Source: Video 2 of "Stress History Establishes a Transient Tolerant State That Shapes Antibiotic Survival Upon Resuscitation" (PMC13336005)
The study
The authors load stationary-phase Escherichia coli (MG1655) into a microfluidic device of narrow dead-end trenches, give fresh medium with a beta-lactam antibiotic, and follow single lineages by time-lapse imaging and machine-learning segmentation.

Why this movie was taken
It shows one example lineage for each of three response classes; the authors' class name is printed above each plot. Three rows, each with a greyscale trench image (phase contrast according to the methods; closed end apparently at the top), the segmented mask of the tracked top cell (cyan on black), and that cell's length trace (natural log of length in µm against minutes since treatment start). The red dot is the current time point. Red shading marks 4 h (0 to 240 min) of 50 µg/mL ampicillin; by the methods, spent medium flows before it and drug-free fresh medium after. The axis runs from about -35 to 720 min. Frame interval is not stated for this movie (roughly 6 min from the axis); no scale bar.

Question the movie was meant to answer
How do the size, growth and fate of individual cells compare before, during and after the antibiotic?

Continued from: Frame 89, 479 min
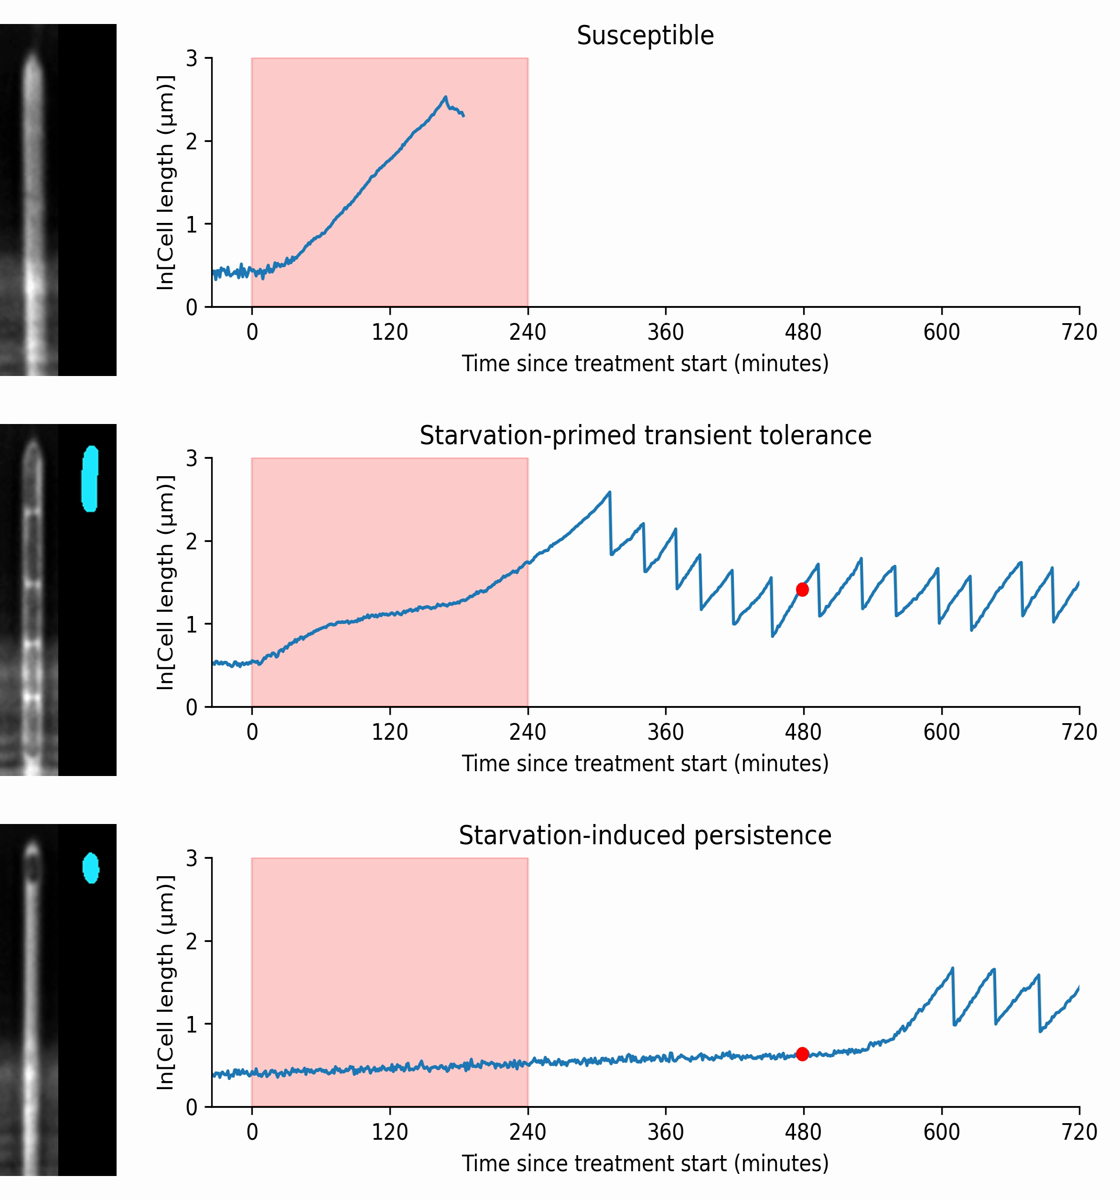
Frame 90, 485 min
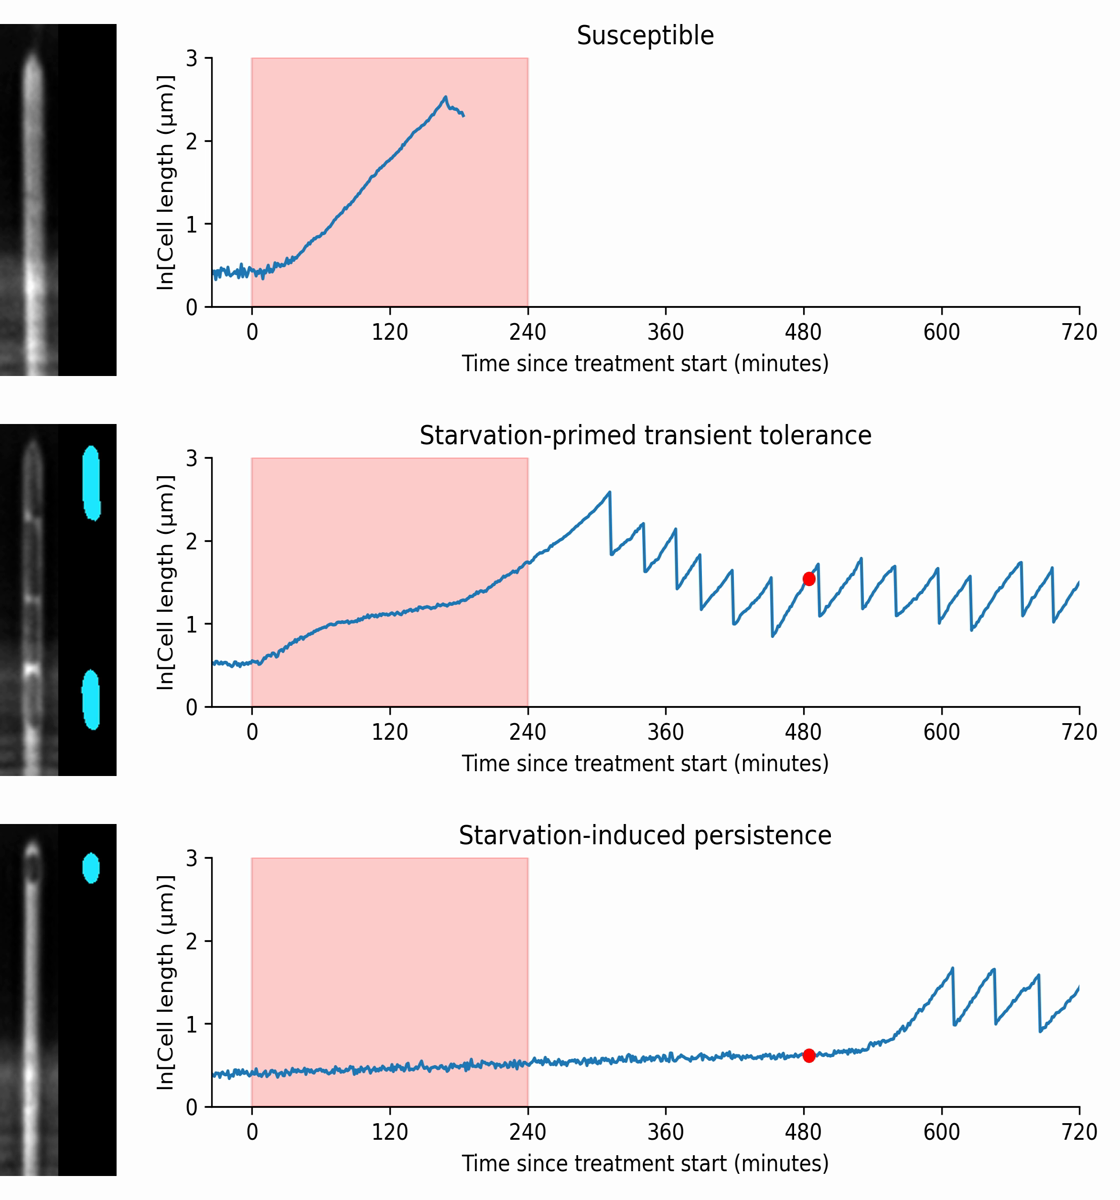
The tolerant family keeps growing as a whole, and the tracked cell is now large enough to divide but shows no resolved septum. It lengthens from about 4.1 to 4.7 µm, holding a doubling time near 30 to 35 minutes. Having added roughly 2.4 µm since birth, it sits at the length where it last divided, so under adder control the divisome is probably assembled or already constricting below resolution.

Its relatives contribute too: each septum shifts outward, and the shift increases with distance from the closed end, as expected if every cell in the file is elongating. Their recovered wall synthesis is therefore not peculiar to the tracked cell. The second mask that appears is a more distant relative picked up by the segmentation, with other cells between them, so it does not mark a new division.

The persister holds near ln length 0.62, compact and dark, still without resolvable growth.

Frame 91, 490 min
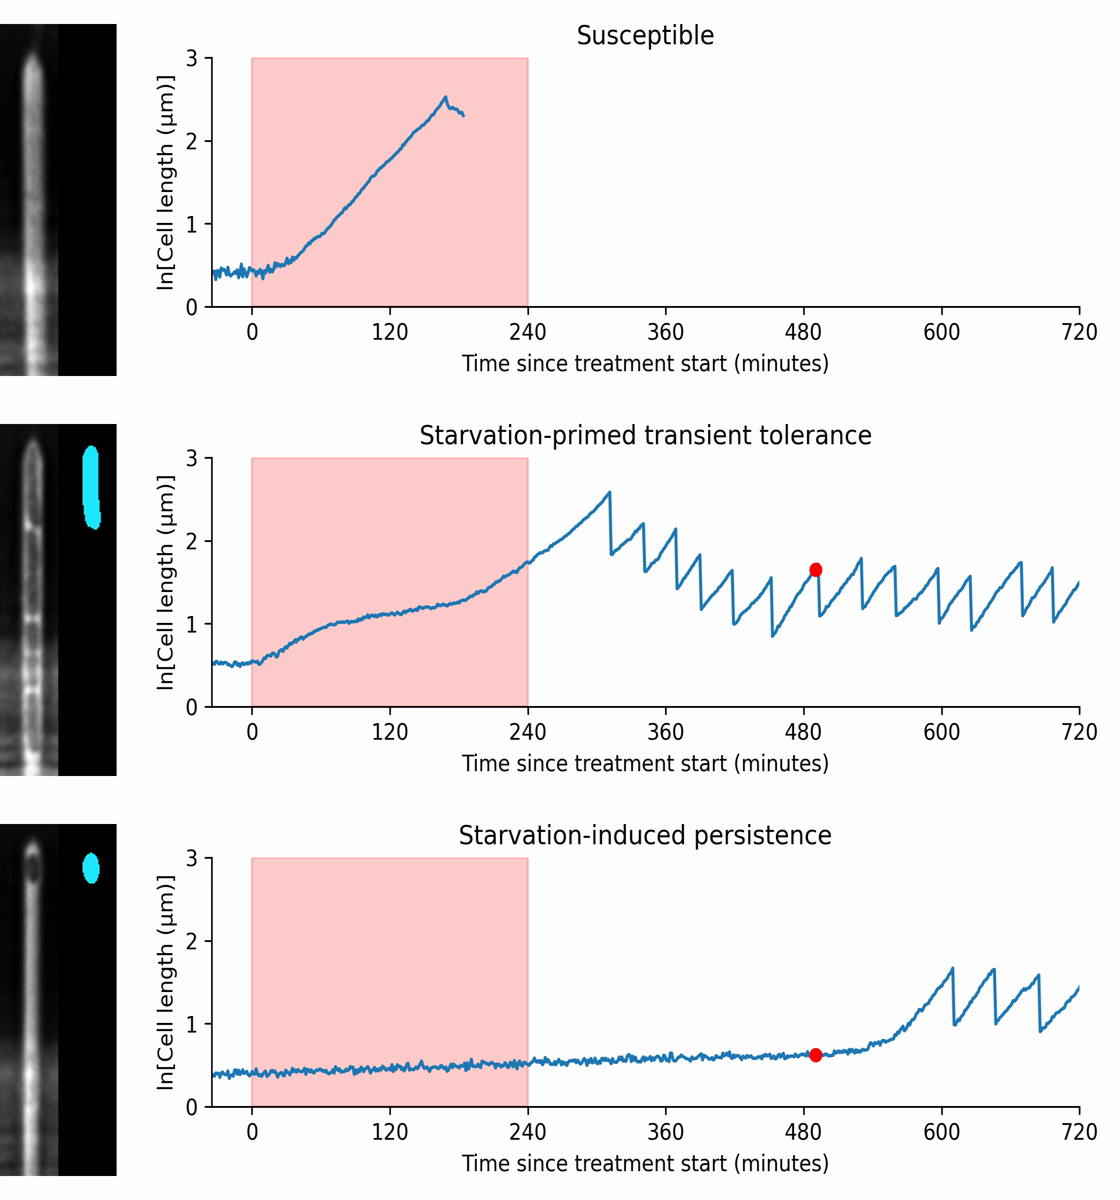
A relative in the recovered tolerant lineage has probably just divided, while the tracked cell keeps elongating past the length at which it last split. A new transverse band lies near the middle of the third cell from the closed end, dividing it into roughly equal halves, so midcell placement of the Z-ring and PBP3-dependent septation appear to work in its relatives too. The septa again shift outward, as continued elongation along the file would produce.

The tracked cell lengthens from about 4.7 to 5.2 µm, still doubling about every 30 minutes, with no septum resolved. It has now added about 2.9 µm since birth, more than in its last cycle but within the 2 to 3 µm seen earlier, so the delay is probably ordinary variation in divisome timing rather than returning division arrest.

The persister stays near ln length 0.62, compact and dark, with no resolvable growth.

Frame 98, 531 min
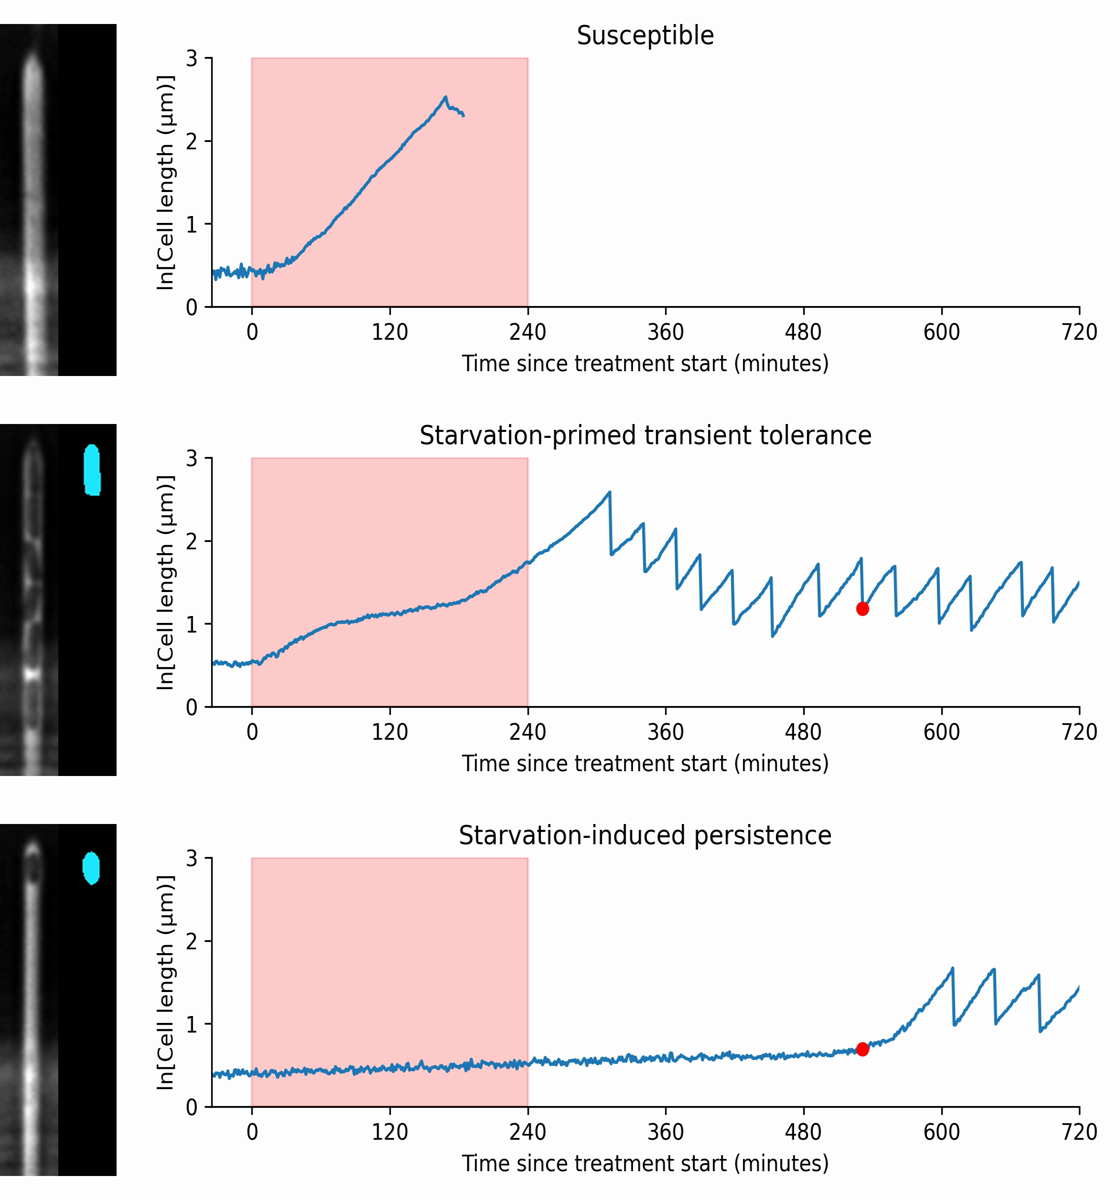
The persister is starting to leave its arrest, more than eight hours after nutrients arrived and nearly five after ampicillin left. It rises from ln length 0.62 to about 0.70 (1.9 to 2.0 µm), mostly after 500 min. That gain in 40 minutes compares with only about 0.2 over the previous eight hours, so slow drift is giving way to growth. Falling ppGpp and rebuilding of ribosomes probably underlie this, though the cell is still compact and undivided.

The tolerant cell splits between 490 and 496 min, which supports ordinary divisome variation over renewed arrest, and again between 525 and 531 min. Its birth length is now about 3 µm, up from 2.3, and it adds nearly 3 µm while doubling about every 35 minutes. Shortening has therefore stopped, and size now fluctuates around a set point, as an adder predicts. Slanted contacts between its relatives suggest fully separated poles slipping past each other.

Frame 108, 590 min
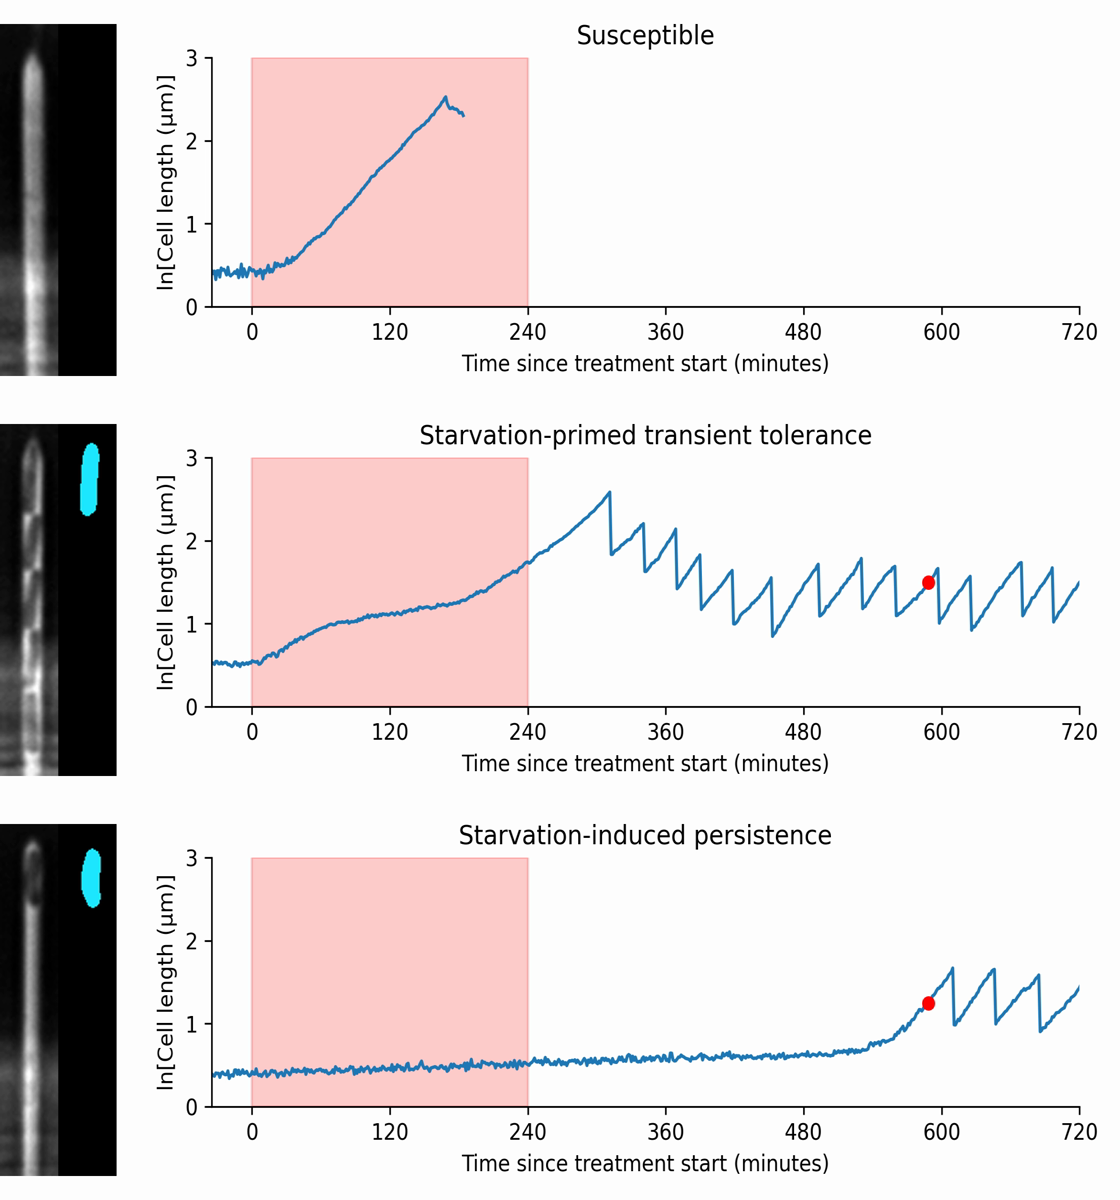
The persister has broken its arrest and is now in sustained growth, showing that it survived ampicillin in a viable state. It lengthens from ln length 0.70 to 1.25, or 2.0 to 3.5 µm. Its apparent doubling time falls from about two hours before 560 min to about 50 minutes afterward. This gradual acceleration suggests self-reinforcing recovery, with new ribosomes probably raising the capacity to make more ribosomes and envelope, rather than osmotic swelling. No septum is resolved yet.

The susceptible cell resumed wall growth under drug and lysed, whereas this cell does so nearly five hours after drug removal. Dormancy therefore probably limited lethal wall turnover during exposure, though one lineage cannot exclude slow damage repair as part of the delay.

The tolerant cell divides between 549 and 560 min at about 3 µm, then reaches 4.5 µm. Its early growth in this cycle is slower, doubling in about 50 minutes, yet birth size holds, as size homeostasis predicts. Its relatives remain dark and increasingly overlap at slanted poles.

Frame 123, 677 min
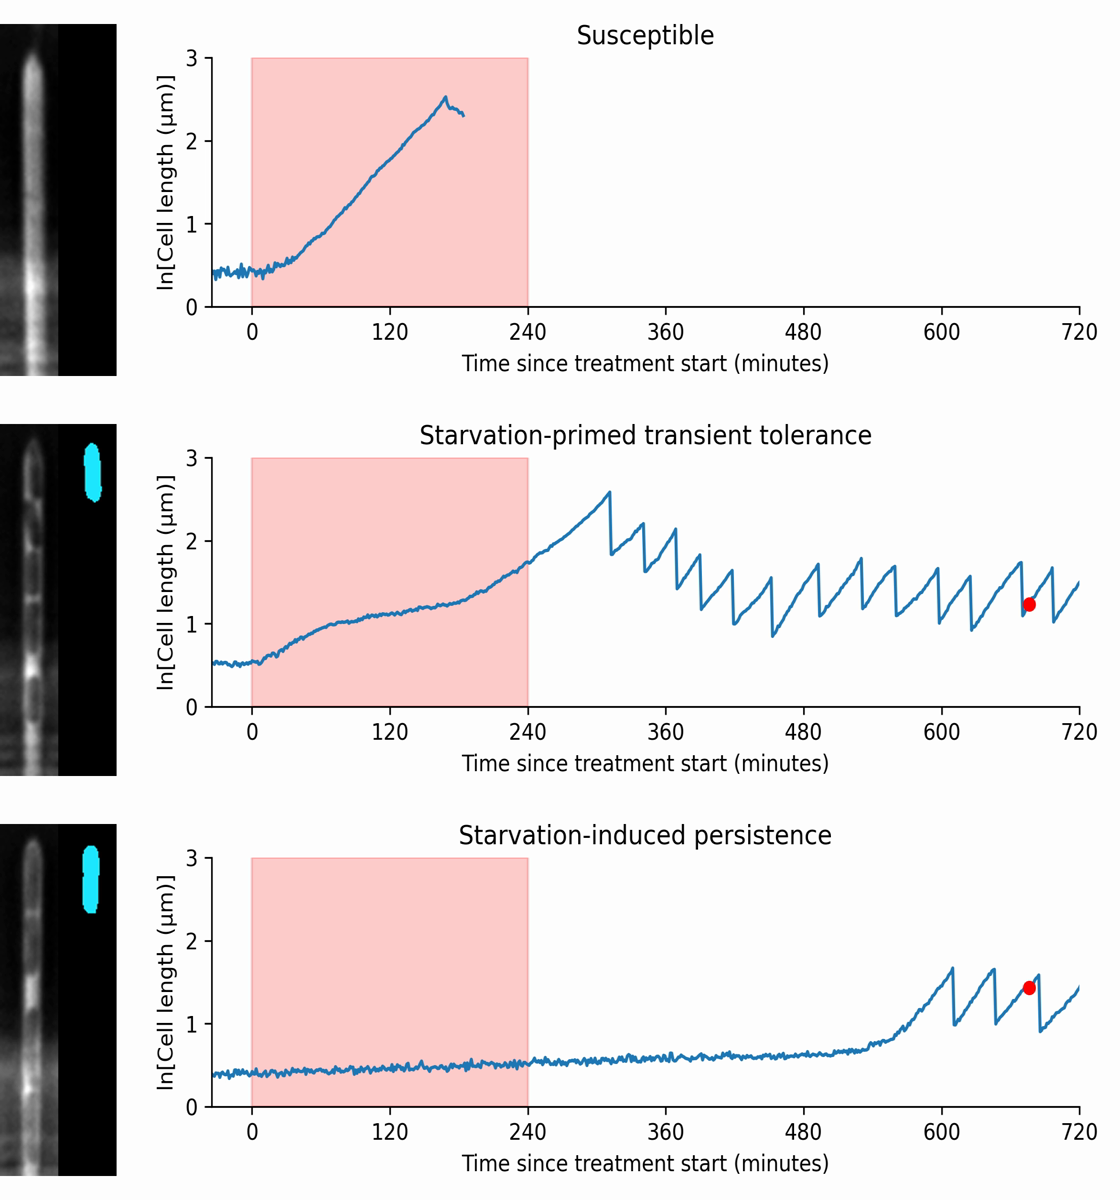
The persister has returned to normal proliferation, and its first division comes without filamentation. It lengthens from ln length 1.25 to about 1.67 (5.3 µm), splits near 610 min and again near 646 min, and is born each time at about 2.7 µm. These sizes closely match the recovered tolerant lineage. A septum separates it from dark descendants extending outward, so its progeny also appear viable. The tolerant cell woke under drug and reached 13 µm before dividing; this cell woke hours after removal, by which time any acylated PBP3 had probably been replaced. Its first full cycle doubles in about 37 minutes, arguing against lasting wall damage. By 677 min it measures about 4.2 µm with a slight waist, perhaps early constriction.

The tolerant cell divides near 597, 625 and 670 min, with births of 2.5 to 3 µm and a similar doubling time. Cycles of 28 and 45 minutes therefore mainly reflect variable division timing. Its relatives have realigned end to end, so their slanted overlap was temporary packing.

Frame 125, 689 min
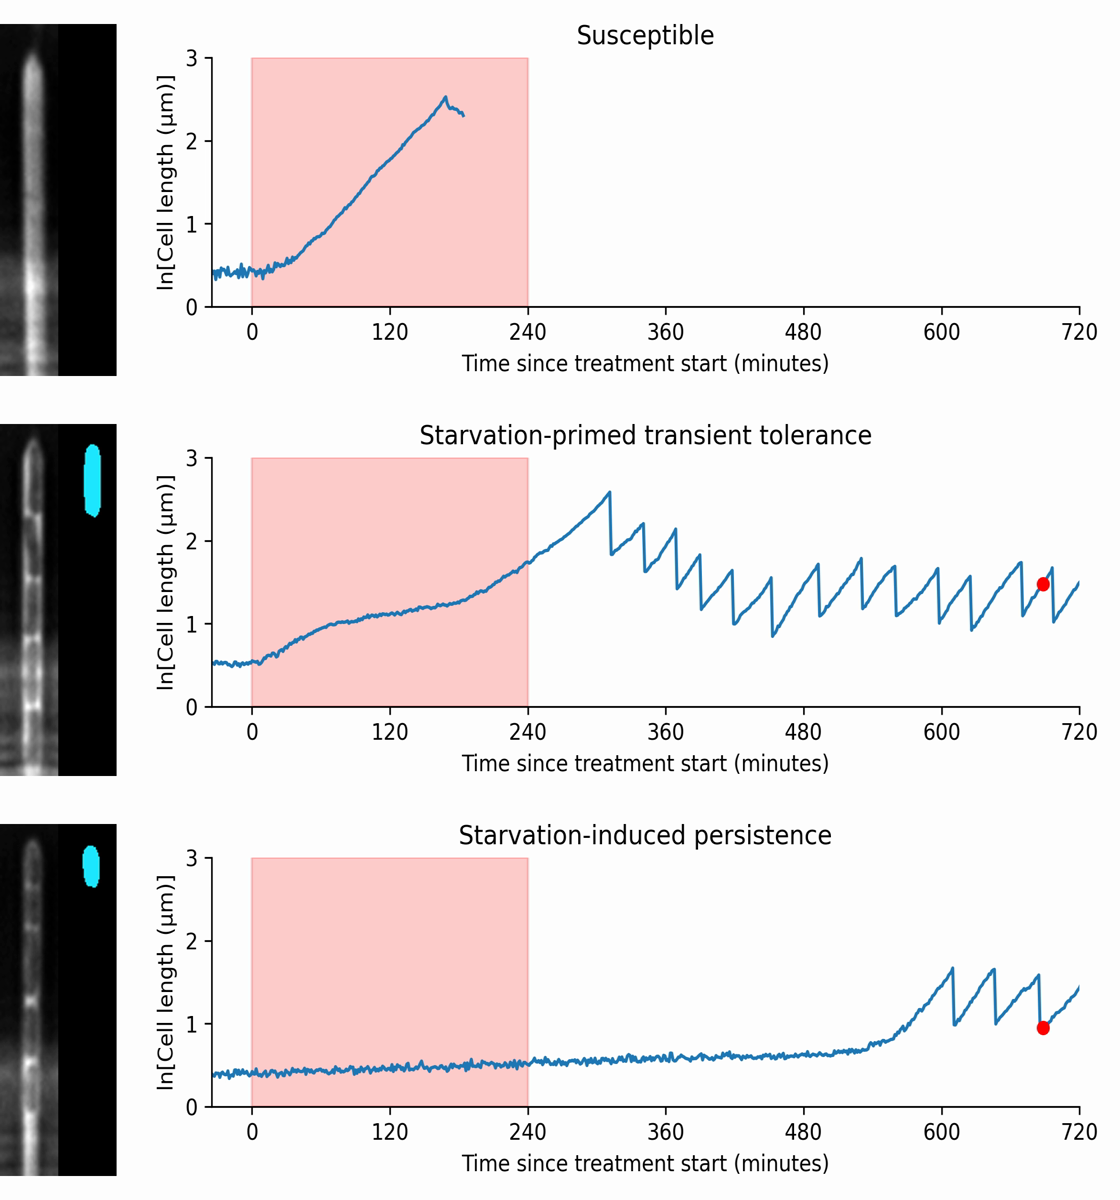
The former persister completes another division between 683 and 689 min, which supports the earlier reading of its slight waist as an active constriction. The cell lengthens from ln length 1.43 to about 1.6 (4.2 to 5 µm). A new septum then crosses it near the middle, leaving the tracked daughter about 2.6 µm long beside a dark sister of similar size. Because elongation continues while the waist is visible, PBP3-dependent septal synthesis probably runs alongside side-wall growth. This cycle lasts about 39 minutes and adds roughly 2.3 µm, close to its previous one, so size control has held since its first division.

The tolerant cell grows from about 3.4 to 4.4 µm, doubling in roughly 35 minutes, with no septum resolved. Its relatives' septa again move outward, farther with distance from the closed end, so the whole file is elongating. The susceptible trench is a still picture here, unchanged since about 193 min, so it cannot show whether anything regrew there.

